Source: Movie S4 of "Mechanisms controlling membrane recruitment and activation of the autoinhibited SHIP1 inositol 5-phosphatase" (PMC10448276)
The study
The authors use purified, fluorescently labelled proteins, artificial supported lipid bilayers on glass and single-molecule TIRF microscopy, plus live neutrophil-like cells, to ask what controls the membrane localization and activity of SHIP1.

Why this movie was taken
It belongs to a panel of well-established lipid-binding domains filmed as reference proteins for comparison with SHIP1. There are no cells here. The protein is the bovine lactadherin C2 domain (LactC2), a phosphatidylserine (PS) sensor, labelled with the dye Dy647 and added in solution at picomolar concentration (2 pM in the related figure). TIRF excites dye close to the glass, so a resolved bright spot reports a labelled molecule at the membrane. Single greyscale panel. The movie legend gives the bilayer as 90% DOPC, 10% PS; the related figure legend says 20% PS, so the exact amount is unsure. Data were collected at 50 ms intervals and play at 20 frames per second; the printed clock runs from 0.00 to 19.90 s. Scale bar 2 µm.

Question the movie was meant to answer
How do individual LactC2 molecules behave on a PS-containing membrane over time, including whether they move and how long each stays?

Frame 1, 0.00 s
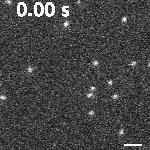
LactC2 molecules are sitting singly on a fluid DOPC bilayer that contains a minority of phosphatidylserine, the lipid they recognise. Other work shows that this discoidin-type C2 domain needs no calcium: loops at one end of its β-barrel cradle the PS headgroup and push hydrophobic side chains into the lipid. A bound domain should therefore be carried sideways with its lipid in two dimensions until it lets go and returns to solution. Molecules in solution move too fast to form a sharp spot, so each resolved spot reports a labelled domain held at the membrane.

About 15 such spots, a few cut by the field edge, are scattered over roughly 17 by 17 µm, or about one per 20 µm². PS is vastly more abundant than this, so the picomolar protein supply, not lack of binding sites, probably keeps the surface sparse. Even the closest pair, under 1 µm apart, is resolved as two spots, and nothing suggests a large cluster or a PS-rich patch. Some spots look slightly uneven, which could be movement during the exposure or just photon noise.

One frame cannot show mobility or dwell time. The following frames will test both, although dye bleaching can also end a track and mimic release.

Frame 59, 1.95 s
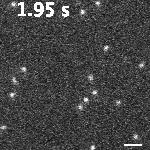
Single LactC2 domains are diffusing sideways while staying attached to the PS membrane. The domain that began above the central group takes steps of roughly 0.3 to 1.3 µm every third of a second. It reverses direction along the way and ends about 2 µm from where it started. Its neighbours move independently of it, so this is thermal diffusion rather than stage drift or flow. The steps suggest a diffusion coefficient of a few tenths of a µm²/s. That is several times slower than a lipid dye tracked in another supported bilayer (about 2 µm²/s, PMC4704007), probably because the inserted loops add drag.

Most interior domains, including the five in the central group, persist for the full 1.95 s, so dwell times are mostly longer than this. Gains and losses are concentrated at the field edge, where domains can simply diffuse in or out, and the count stays near 15. I see no clear release or landing in the interior. Domains already collide: two below the centre overlap in one brighter spot at about 0.40–0.55 s, and another central pair does so near 1.70 s. Both pairs reopen, which gives no sign of lasting association.

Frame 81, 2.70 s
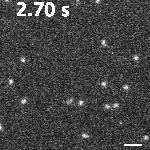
A LactC2 domain has probably landed on the membrane from solution: between 2.05 and 2.10 s one appears well inside the field, to the right of the central group, about 2 µm from the field edge and too far from its neighbours to have diffused there. A dye recovering from a dark state would look the same. It then wanders like the others and is still bound at 2.70 s, so it engages PS for at least 0.6 s and diffuses from the outset.

The central domains disperse independently but stay bound. One travels about 3.5 µm in 0.75 s, yet it does so in a continuous run of steps of half a micrometre or less, so it moved along the membrane rather than releasing and being replaced. At left, two domains approach to about 1 µm and then part to nearly 3 µm, again without lasting association. Steps measured over 0.2 s suggest roughly 0.5 µm²/s, so the inserted loops still appear to slow the domain compared with a free lipid.

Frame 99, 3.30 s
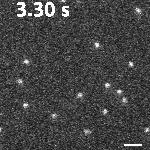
Two LactC2 domains collide on the PS membrane and part again, with no sign that they bind each other. This pair, right of centre, starts about 1 µm apart, overlaps into one elongated spot near 2.80 s, separates by 2.90 s and is about 2.5 µm apart at 3.30 s. The domains could have swapped identities during the overlap. The upper two at left likewise approach to about 1.4 µm and part again.

All twelve interior domains can be followed throughout, so I see no release, and the one that probably landed near 2.1 s has apparently stayed at least 1.2 s. One domain enters at upper right by diffusing in across the field edge, not by landing. Brief dimming that recovers probably reflects movement during exposure or dye fluctuation, not unbinding.

Most domains move 0.4–1.1 µm net, and the left member of the central pair about 2.4 µm. Together these give roughly 0.4 µm²/s, close to the earlier values.

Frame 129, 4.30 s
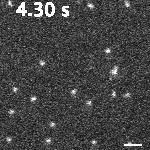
LactC2 keeps diffusing on the PS membrane without visibly letting go. All twelve interior domains can be followed to 4.30 s, so the one that probably landed near 2.1 s may now have stayed at least 2.2 s, if its identity was kept through the close passes. The count rises from about 16 to 19, but the newcomers appear at or near the field edge, so lateral diffusion explains them better than binding from solution.

Net displacements over this second are about 0.7–2.0 µm in different directions, giving roughly 0.4–0.5 µm²/s, which supports the last estimate.

Right of centre, two domains converge between 4.10 and 4.30 s and overlap in one brighter, elongated spot. Two separate emitters within about a resolution width explain this without dimerisation. Nearby pairs came within about 1 µm at 3.60 and 3.80 s and then parted, so this is probably another chance encounter, but only later frames can show whether these two separate.

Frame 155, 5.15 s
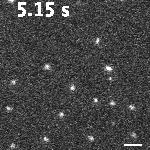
LactC2 now shows its first clear interior loss. A domain on the left, over 3 µm from the field edge, is bright at 4.60 s, dim at 4.65 s and gone at 4.70 s; its neighbours are too far away for it to have become one of them. Release from PS or one-step dye bleaching would look the same. Losses at the top are domains diffusing out.

The overlapping pair right of centre starts to resolve by 4.40 s, overlaps again at about 4.65–4.75 s, reopens to roughly 0.8 µm and overlaps once more by 5.15 s. Gaps of that size are far beyond protein contact, so they are not a stable dimer. Meeting again within a second is expected in two dimensions, where molecules that have just parted are still close, so no attraction is needed.

Just below them, a dimmer spot barely moves from 4.30 to 5.15 s. It is about half as bright as a mobile domain and is probably a molecule stuck at a bilayer defect or on glass, or an impurity, rather than LactC2 on fluid lipid.

Other domains move 0.3–1.6 µm, giving roughly 0.3 µm²/s, slightly below the last estimate but within sampling error.

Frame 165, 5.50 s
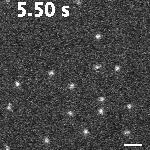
The pair of LactC2 domains that lingered right of centre now comes apart, so their closeness was a long chance encounter rather than binding. They resolve by 5.20 s, are about 1.4 µm apart at 5.25 s and just over 2 µm apart at 5.50 s. Two other domains below them drift together to about 1 µm at 5.30 s, swing round each other and remain about 1.3 µm apart, again without merging.

The dim, nearly immobile spot beneath the pair flickers, then is lost between 5.30 and 5.40 s. That fits bleaching or release of a single trapped emitter; it does not tell us how long mobile LactC2 stays on PS.

All fourteen mobile interior domains persist, so I see no further release of PS-bound protein. The lower-left domain dips out across the field edge and one probably returns there, which is diffusion. Net displacements of about 0.2–1.3 µm in 0.35 s give roughly 0.5 µm²/s, so the lower value in the last note was probably sampling scatter.

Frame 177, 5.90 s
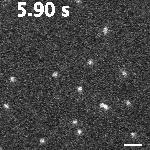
The two LactC2 domains that were about 1.3 µm apart right of centre meet again, so my remark that they did not merge held only until 5.50 s. They close to about 0.8 µm by 5.55 s, overlap at 5.75 s, part to about 0.7 µm at 5.80 s and overlap again at 5.90 s. A tight dimer would not repeatedly open to several hundred nanometres, so two independently diffusing emitters remain the simplest reading, though weak or brief contacts cannot be excluded. Two domains below the centre also converge, from about 2.7 to 1.2 µm.

All fourteen interior domains stay bound; the losses are at the field edge. About 75 molecule-seconds watched so far include one clear interior disappearance, so mean dwell is probably tens of seconds, with bleaching possibly making it look shorter. One event makes this very uncertain. Net displacements of 0.3–1.1 µm in 0.4 s give roughly 0.35 µm²/s, consistent with the earlier range.

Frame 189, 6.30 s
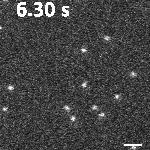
A second LactC2 domain now disappears from the interior of the PS membrane. Left of centre, it is still bright at 6.10 s and gone at 6.15 s, more than 6 µm from any field edge and about 3 µm from its nearest neighbour. Release from PS or one-step bleaching fits equally well. Two losses in about 80 molecule-seconds still put mean dwell in the tens of seconds, very uncertainly. The lower-left domain instead diffuses out across the field edge.

The pair right of centre overlaps until 6.00 s, when it forms one compact bright spot, then separates to about 0.7 µm at 6.10 s and 1.1–1.2 µm through 6.30 s, so there is no stable dimer.

Two domains below centre travel about 1.7 µm the same way while staying 1.0–1.4 µm apart, too far for contact. Others move in different directions, so this is probably chance rather than flow. Displacements of 0.4–1.8 µm give roughly 0.9 µm²/s, above earlier values; with only twelve tracks, this is probably mostly sampling scatter.

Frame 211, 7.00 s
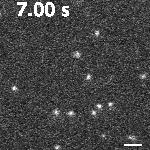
LactC2 stays bound and keeps diffusing. All ten domains well inside the field persist from 6.30 to 7.00 s, so two interior losses now stand against nearly 90 molecule-seconds. Domains cross the left and lower field edges, which is lateral diffusion rather than exchange with solution.

The pair below and right of centre overlaps again at 6.80–6.90 s, then resolves to about 0.95 µm by 7.00 s. Repeated opening still argues against a tight dimer. In two dimensions, diffusing molecules often revisit each other, so a shared PS patch or weak contact is not needed, though neither is excluded. The two domains that earlier travelled together separate to about 2.8 µm at 6.80 s, supporting chance rather than flow.

The dim, immobile spot right of centre lights up again: it appears at 6.40 s and is almost lost at 7.00 s. It lies within about 0.1 µm of the spot that went dark near 5.4 s and has the same brightness, about half that of a mobile domain. One stuck, blinking emitter probably explains both, though repeated trapping at one defect is possible. Neither is a normal fluid-phase dwell.

Displacements of 0.4–1.2 µm give roughly 0.3 µm²/s, so the previous 0.9 was probably scatter.

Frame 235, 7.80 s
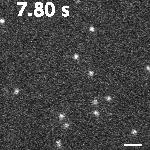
LactC2 remains bound and mobile: the ten domains inside the field at 7.00 s are all still there at 7.80 s. That brings the watch to just under 100 molecule-seconds with two clear interior losses, which still favours dwell times of tens of seconds. The domain gained near the upper left corner was already at the edge at 7.00 s, so it diffused in rather than landing.

Two domains below centre now meet. They close from about 1.7 to 0.7 µm by 7.30 s, turn around each other, stay near 0.75 µm until 7.55 s and open to about 1.1 µm, possibly with swapped identities. The pair to their right, which had overlapped repeatedly, stays mostly about 1.6 µm apart, further weakening the case for a stable dimer.

The dim spot right of centre is gone, and a faint one below is lost by 7.15 s; neither is a secure LactC2 release.

Net displacements of about 0.3–1.4 µm give only about 0.2 µm²/s, a low value that a dozen tracks could produce by chance.

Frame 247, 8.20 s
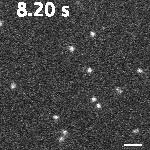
LactC2 stays bound and diffusing: all eleven domains inside the field at 7.80 s are still there at 8.20 s. The watch now passes 100 molecule-seconds with two clear interior losses, so mean dwell in the tens of seconds still fits. One domain at the right edge can be followed about 1 µm inward, a direct example of lateral entry rather than landing. The upper-left domain drops out of view and reappears at the boundary, probably by crossing it.

Neighbours are also changing. Right of centre, the two domains that overlapped repeatedly come back together, from about 1.3 to 0.9 µm, while the third domain beside them leaves, from about 1.5 to 3 µm from its nearer neighbour. The departing domain looks streaked at 8.10 s, as expected from movement during exposure. Below centre, the close pair opens to nearly 2 µm while its lower member nears a third domain, to about 0.85 µm. Such partner switching and chance re-meeting suit free diffusion better than specific binding.

Displacements of 0.2–1.5 µm give roughly 0.4 µm²/s, so the previous 0.2 was probably sampling scatter.

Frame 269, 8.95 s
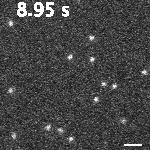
Every LactC2 domain present at 8.20 s is still on the PS membrane at 8.95 s. Roughly 110 molecule-seconds have now passed with two clear interior losses, so mean dwell in the tens of seconds still fits, loosely. The two apparent newcomers at left first show at the edge and are then seen about 1.1 and 1.5 µm inside, which is lateral entry rather than landing.

Two close pairs repeat the meet-and-part pattern. Right of centre, the same two domains that met at 6.80–6.90 s overlap again, in one bright spot at about 8.25–8.50 s. They resolve to about 1.2 µm at 8.60 s and are nearly 2 µm apart by 8.95 s; one of them now lies about 1.2 µm from the third domain there. Below centre, the pair overlaps at 8.60 s and opens to about 1.5 µm. Identities may have swapped during the overlaps, but neither pair forms a lasting dimer.

Domains that smear and dim at 8.80 s recover, as expected for fast movement during exposure. Displacements of 0.2–2 µm again give about 0.4 µm²/s.

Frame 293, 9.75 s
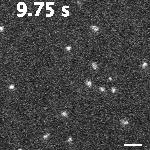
LactC2 stays bound and diffusing: the 14 domains present at 8.95 s can all be linked to 9.75 s, although two have reached the left and lower edges. About 120 molecule-seconds now contain two clear interior losses, so dwell of tens of seconds still fits.

The faster movers travel in short successive steps, none above about 0.5 µm per 0.05 s between 9.15 and 9.40 s, so they slide along the membrane rather than release and rebind. The pair below centre opens from about 1.4 to over 3 µm. In the trio right of centre, two domains close to about 0.9 µm at 9.60 s and part to about 1.6 µm, so neighbours again change without dimerising.

The dim, immobile spot lights up for a third time by 9.50 s, just above the trio. It sits at the same place as the spots seen near 5 and 6.7 s, within about 0.1 µm, and is as bright as they were, so it is probably one stuck, blinking emitter rather than a fresh LactC2 arrival; repeated trapping at a defect is less likely but possible. Net displacements of 0.1–2 µm again give about 0.4 µm²/s.

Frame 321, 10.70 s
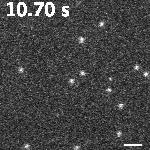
A third LactC2 domain disappears from the membrane interior. The one below centre is clear at 9.90 s, gone by 10.05 s and does not return. It was about 4 µm from the field edge and over 3 µm from its neighbours, too far to have merged or diffused out. Release from PS and one-step bleaching again look alike. Three losses in roughly 130 molecule-seconds still put mean dwell in the tens of seconds, loosely.

The other losses are at the left and lower edges. At right, a newcomer overlaps an edge domain at 10.50 s and is about 1.3 µm from it by 10.70 s; lateral entry is likely, though landing near the edge is possible.

In the trio, the lower two domains part from about 1.1 to 2.2 µm, with identities unsure. The dim spot above them flickers but stays put for over a second, supporting trapping or an impurity. Net displacements give roughly 0.6 µm²/s, within the earlier spread.

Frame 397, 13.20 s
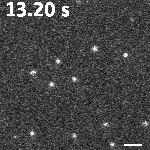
LactC2 remains on the PS membrane through this longer stretch: the eleven ordinary domains still in the field can all be linked from 10.70 to 13.20 s. That brings the watch to roughly 155 molecule-seconds with three clear interior losses, supporting a mean dwell of tens of seconds. One member of the central pair moves about 2 µm within half a second at the start, but through successive steps of half a micrometre or less, so it is diffusing rather than being replaced. The rightmost domain is lost at the field edge, while two along the lower edge diffuse inward.

The central pair closes to about 1 µm at 11.10 s, then parts to about 2.6 µm. Two domains at lower right overlap in one brighter, elongated spot at 11.95 s and are about 2.2 µm apart by 12.40 s, again without stable dimerisation.

The dim spot stays put until 12.70 s and is dark from 12.75 s, an abrupt loss that fits a single stuck emitter. Faint signals near the corners at 13.20 s are not secure landings. Short-interval steps give roughly 0.4 µm²/s.

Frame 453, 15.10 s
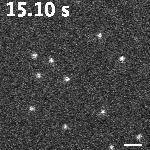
LactC2 simply keeps wandering on its PS membrane: ten ordinary domains can be followed from 13.20 to 15.10 s, with no clear interior loss or landing. The watch reaches about 175 molecule-seconds with three interior losses, so a mean dwell of tens of seconds still holds, loosely. A domain at the lower-left edge at 13.85 s is gone by 14.15 s, but it sat under 1 µm from the boundary, so lateral crossing is likely. Another drops out and reappears along the lower edge. Its interior neighbour takes a fast excursion in steps of about half a micrometre, with no break that would mark release.

The four domains left of centre rearrange without any two coming closer than about 1.6 µm. More domains move up than down, but two go the other way and a faint spot at the top edge stays put, so this is chance rather than stage drift. Weak flickers at right are not secure binding events. Net displacements of 0.5–2.7 µm give roughly 0.3 µm²/s, within the earlier range.

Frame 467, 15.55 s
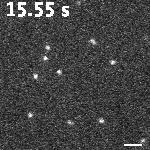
LactC2 keeps diffusing without visibly leaving the membrane: ten domains can be followed from 15.10 to 15.55 s, bringing the watch to roughly 180 molecule-seconds with three clear interior losses. The domain at the lower edge disappears after 15.30 s while touching the boundary, so lateral exit is the simplest reading. A dim, nearly stationary spot just above it, visible by 15.25 s and lost by 15.55 s, is probably a brief trapped emitter or impurity rather than a secure binding event.

Among the four domains left of centre, the upper two close from about 1.9 to 1 µm by 15.50 s and are about 1.2 µm apart at 15.55 s, again without overlapping. The upper one looks two-lobed at 15.50 s, along its direction of travel, then compact again, so movement during exposure explains it better than a second molecule. Net displacements of 0.3–1.7 µm in varied directions give roughly 0.5 µm²/s, within the earlier range.

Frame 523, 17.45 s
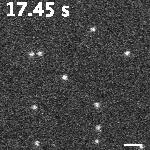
A fourth LactC2 domain disappears from the membrane interior. The lowest of the four left of centre diffuses downward, is last seen at 16.30 s and is gone at 16.35 s. It was more than 4 µm from the field edge and over 3 µm from its neighbours, so merging or lateral exit is unlikely. Release from PS and one-step bleaching remain equally possible. Four losses in about 200 molecule-seconds put mean apparent dwell near 50 s, still very uncertain.

The upper pair there now meets and reopens several times. The domains merge into one compact bright spot at 15.65–15.75 s, resolve by 15.85 s, touch again near 16.15 s and open to nearly 2 µm at 16.55 s. They merge again around 17.05–17.15 s and 17.30–17.40 s, and are about 0.9 µm apart at 17.45 s. Independent diffusion at this speed can keep two molecules near each other for seconds, and repeated reopening argues against a stable dimer, though brief weak contacts cannot be excluded.

Two domains first seen at the lower edge diffuse inward. The others move in continuous short steps without sign of exchange, and net displacements again give roughly 0.4 µm²/s.

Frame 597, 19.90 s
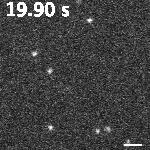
LactC2 leaves view twice more from the membrane interior. The upper-right domain is sharp at 18.40 s and gone at 18.45 s, about 2.5 µm from the right edge, roughly ten typical steps away, so it did not slip out sideways. The domain near the centre is still visible at 19.85 s and gone at 19.90 s; the two survivors to its left are both present throughout, so it merged with neither. Release from PS and bleaching still look alike. Six losses in roughly 220 molecule-seconds suggest an apparent dwell near 40 s.

Over the movie the field falls from about 15 domains to eight, with only one probable landing. At steady binding, landings should balance releases, so the imbalance hints that bleaching contributes and true dwell is longer, though net edge exits and chance also matter.

The left pair overlaps at 17.70–17.85 s, meets again at 19.25–19.40 s and ends about 2.6 µm apart; two domains below right of centre also overlap at about 19.30–19.40 s and reopen. So again there is no lasting dimer. Steps give roughly 0.5 µm²/s: LactC2 binds PS for long periods while remaining freely mobile.

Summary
LactC2 is a peripheral PS sensor. Other work shows that its loops cradle the PS headgroup without calcium and dip into the lipid. Here, single labelled domains sat sparsely on the bilayer, about 15 spots at 0.00 s, and diffused sideways independently at about 0.5 µm²/s. Most outlasted any short stretch of the movie. One probably landed from solution at 2.10 s. Six clear interior losses came at about 4.7, 6.15, 9.95, 16.35, 18.45 and 19.9 s. Each could be release from PS or dye bleaching. Most other gains and losses were lateral crossings of the field edge. Domains often met, sometimes overlapping in one bright spot, as right of centre at 5.15 s, but every overlap I could follow reopened. By 19.90 s about eight spots remained. Throughout, LactC2 behaved as a mobile, probably monomeric protein held on a fluid membrane for tens of seconds.

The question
The movie answers the mobility part clearly: individual LactC2 domains move freely in two dimensions, shown by continuous tracks such as 2.70–3.30 s and 8.20–8.95 s. Interior tracks advance in short steps, about 0.26 µm per 0.05 s, with no convincing jumps that would suggest hopping off and back on. Relative motion of two domains is much the same at about 1 µm apart as at several, and simulated independent molecules linger together as long as the longest pair here, so no attraction is needed.

It answers the dwell part only partly. Many domains stay for seconds: every interior domain is followed through 7.00–8.95 s. Six interior losses (4.65–4.70, 6.10–6.15, 9.90–9.95, 16.30–16.35, 18.40–18.45 and 19.85–19.90 s) in roughly 220 molecule-seconds suggest an apparent dwell near 40 s. That estimate rests on few events, with identities uncertain after overlaps. Bleaching cannot be separated from release, and many tracks end at the field edge.

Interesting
1. A dim, immobile spot right of centre is lit at about 4.3–5.35, 6.4–7.0 and 9.5–12.7 s, each time at the same place within about 0.1 µm and at the same brightness, about half that of a mobile domain, and dark in between. One stuck, blinking emitter is the likeliest reading; one bilayer defect that traps molecules repeatedly is possible. High confidence in the shared place, moderate in the cause. Test: image before adding protein, photobleach the site, and check bilayer continuity there with a labelled lipid.

2. Interior losses outnumber landings six to one, as spots fall by half. Landings are frequent in the paper's companion PH-domain movies and roughly match losses there, so this kind of movie can show them. Bleaching probably contributes here, though chance and slow depletion of protein could too. Moderate confidence. Test: vary laser power or frame interval and compare apparent dwell.

3. LactC2 is slow for a peripheral protein: about 0.5 µm²/s, against roughly 1–2 µm²/s for the TAPP1 PH domain in its companion movie and about 2 µm²/s for a lipid dye in another supported bilayer (PMC4704007). Deep loop insertion, or several PS lipids held at once, could add drag; a different bilayer preparation could also matter. Moderate confidence in the difference, low in the cause. Test: track LactC2, its loop mutants and a labelled lipid on the same bilayer while varying PS content.

